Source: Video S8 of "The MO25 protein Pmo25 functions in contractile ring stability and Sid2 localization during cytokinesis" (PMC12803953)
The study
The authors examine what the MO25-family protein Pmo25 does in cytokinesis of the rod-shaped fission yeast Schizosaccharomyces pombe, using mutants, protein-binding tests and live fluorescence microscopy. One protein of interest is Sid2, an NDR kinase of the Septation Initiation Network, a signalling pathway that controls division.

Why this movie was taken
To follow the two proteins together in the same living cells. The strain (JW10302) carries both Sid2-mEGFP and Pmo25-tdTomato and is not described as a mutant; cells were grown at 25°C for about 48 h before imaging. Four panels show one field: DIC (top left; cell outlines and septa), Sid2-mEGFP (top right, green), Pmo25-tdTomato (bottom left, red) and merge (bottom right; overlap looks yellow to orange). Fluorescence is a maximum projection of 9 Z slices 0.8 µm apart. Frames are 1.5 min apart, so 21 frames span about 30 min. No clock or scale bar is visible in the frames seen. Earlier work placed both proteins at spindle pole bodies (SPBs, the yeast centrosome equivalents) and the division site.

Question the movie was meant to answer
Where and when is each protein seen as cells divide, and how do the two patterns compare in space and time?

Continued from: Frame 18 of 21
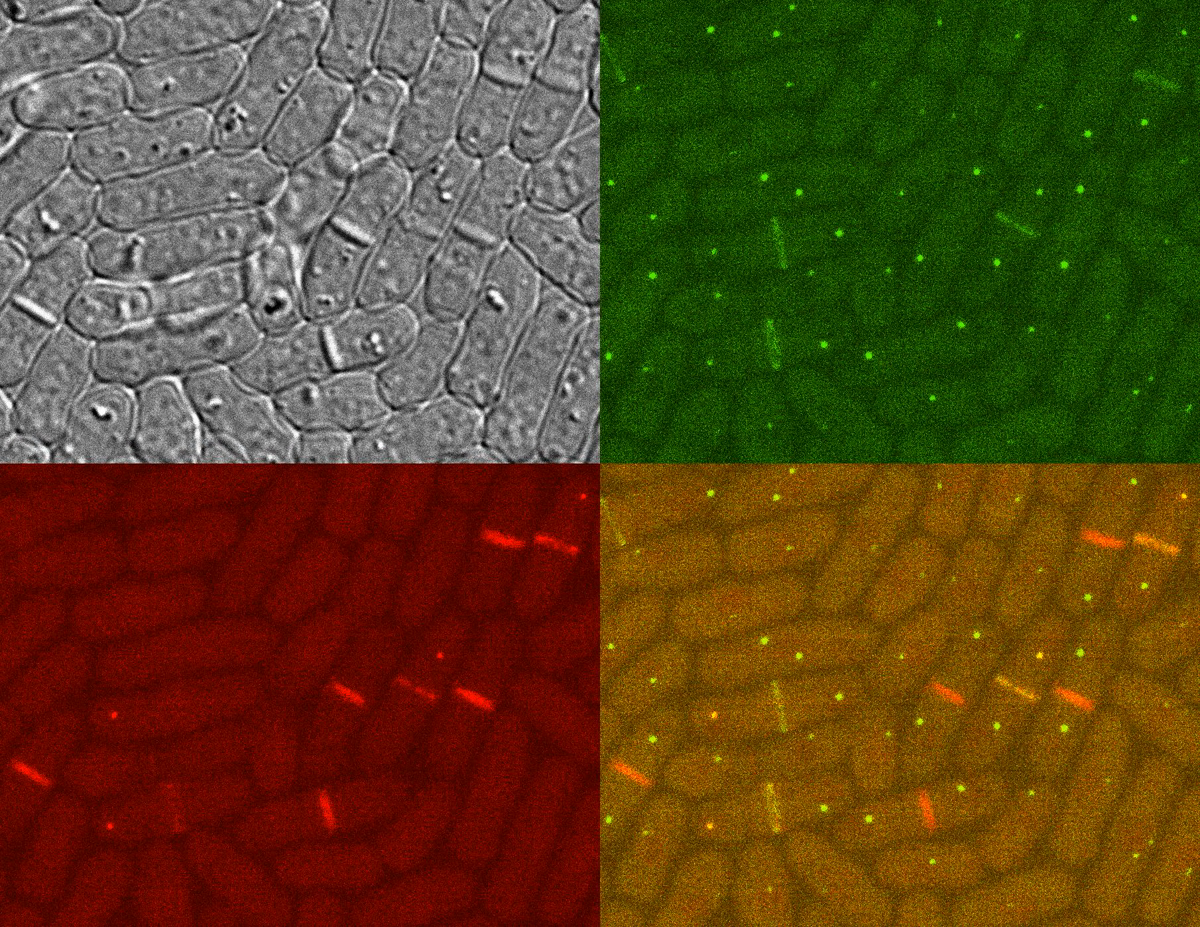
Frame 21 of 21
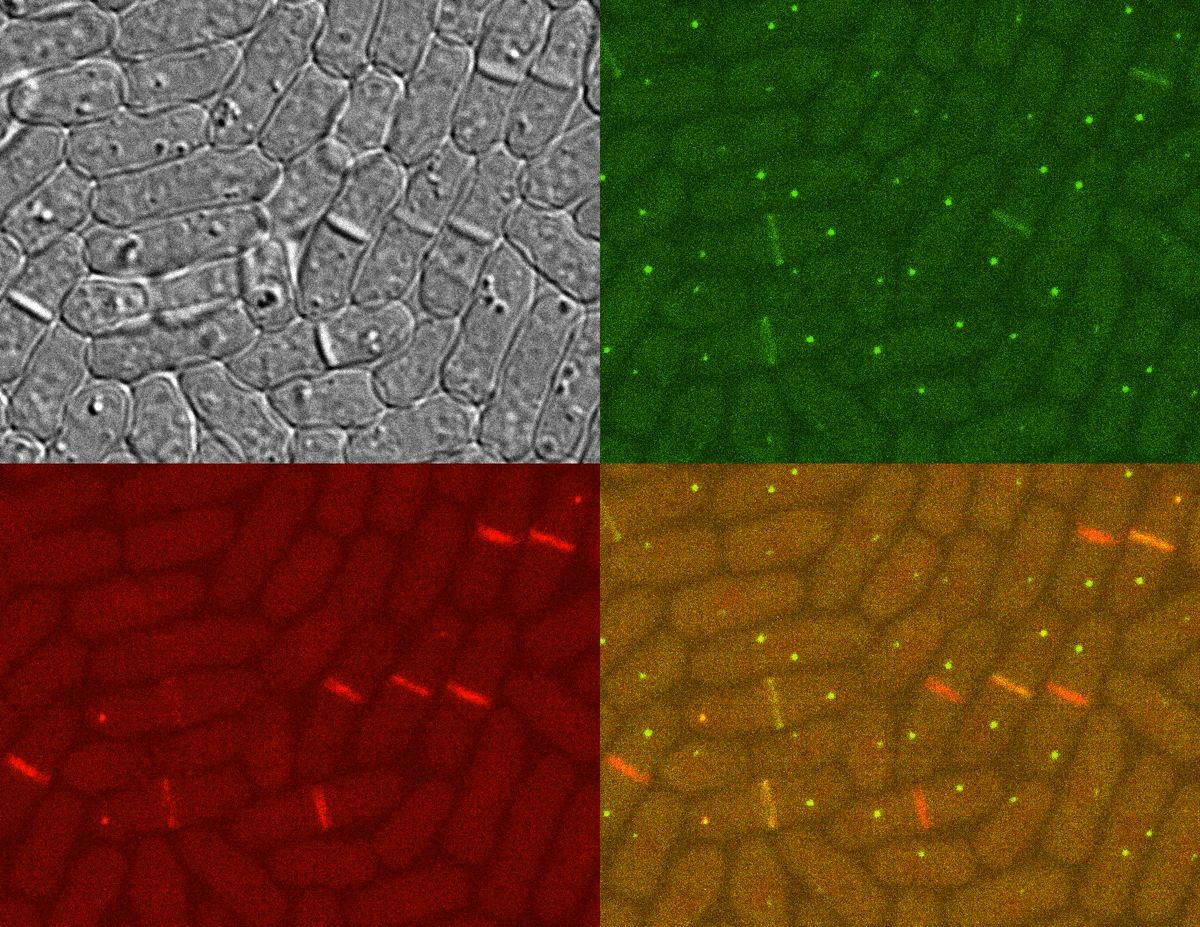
Pmo25 is shifting its balance from the SPB to the division site in the middle of the more advanced cells: its SPB spot fades unevenly to less than half its strength over 4.5 min while its band becomes stronger and more continuous. Sid2 remains at that cell's SPBs and across the septum, so Pmo25's SPB exit can begin before Sid2 clearly leaves the division site, the order seen in the older septating cells. Whether the same molecules move is unknown. The upper cell's band also strengthens, but its SPB spot persists, so the two changes are not tightly coupled.

In the lower left-hand cell, Pmo25 sharpens into a line with brighter edges. The upper one shows only a trace, and the cell at the upper left edge still has Sid2 alone.

The older septa keep Pmo25 without detectable Sid2, and none separates. Pieced together from different cells, Sid2 reaches the division site first, around the end of anaphase; the proteins overlap around early septum formation; Sid2 then retreats toward mid-septum and disappears, and Pmo25 stays across the cell until separation. At SPBs, Sid2 persists while Pmo25 binds one only transiently.

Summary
Fission yeast divide by building a septum behind a contractile ring, then digesting it to release the daughters. In these unsynchronised cells, Sid2 stays at SPBs through most stages and visits the division site temporarily. Pmo25 appears at one SPB in elongating anaphase cells, later builds up at mid-cell and remains there until separation.

In two advanced cells, faint Sid2 lines at 3 min became clear by 7.5 min as their SPBs moved back from full anaphase spacing. Weak Pmo25 followed by 12 min and strengthened through 30 min, with faint septa emerging at about 16–21 min. Two left-hand cells repeated this order: Sid2 appeared at about 12–16.5 min, just before their SPBs stopped separating, and by 30 min Pmo25 was a line in one and a trace in the other.

In older septating cells, Sid2 narrowed toward mid-septum and left while Pmo25 stayed across the cell. Three daughter pairs separated, by about 6, 9 and 13.5 min; Pmo25 lingered on their new ends, then faded. No single cell was followed through the whole sequence.

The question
The movie answers this partly: the order is clear, but exact durations are not. At the division site, Sid2 arrives first, and a detectable Pmo25 line follows roughly 6–10 min later (frames 3–12; repeated in frames 9–21). The proteins then overlap across the full cell width around early septum formation (frames 12–21). Sid2 leaves first, shrinking inward (frames 1–9 and 9–18), while Pmo25 persists until separation (frames 5, 7 and 10). At SPBs, Sid2 marks both, whereas Pmo25 is detected at only one, from anaphase until around septation; in three septating cells it left that SPB before Sid2 had left the division site. Weak Sid2 and diffuse Pmo25 limit the exact timing, and colocalisation at this resolution does not show binding.

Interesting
1. Pmo25 outlasts Sid2 for a long time. The central septating cell loses detectable Sid2 by about 6 min but keeps Pmo25, unseparated, at 30 min. Pmo25 may support a late partner, perhaps its known binding partner, the kinase Nak1 (PMC3224761), in separation. The persistence is clear; the role is a guess. Image Pmo25 with Nak1 and a septum-digesting enzyme, and deplete Pmo25 after septum closure.

2. Pmo25 leaves the SPB without tight coupling to its arrival at mid-cell. By 30 min, the middle cell's spot has lost more than half its strength, while the upper cell's persists as its band strengthens. The two pools may be regulated separately. Confidence is moderate, from few cells. Photoconvert the SPB pool and see whether it reaches the septum.

3. The two proteins leave with different shapes. In at least four septating cells Sid2 shortens to a central patch before vanishing, while Pmo25 still spans the cell. Sid2 may stay with the closing ring or membrane edge while Pmo25 remains along the new septum membrane. The narrowing is clear, but its cause is a guess because neither ring nor membrane is labelled. View divisions end-on with ring and membrane markers, and inhibit Sid2 to test whether it is needed for Pmo25 loading.

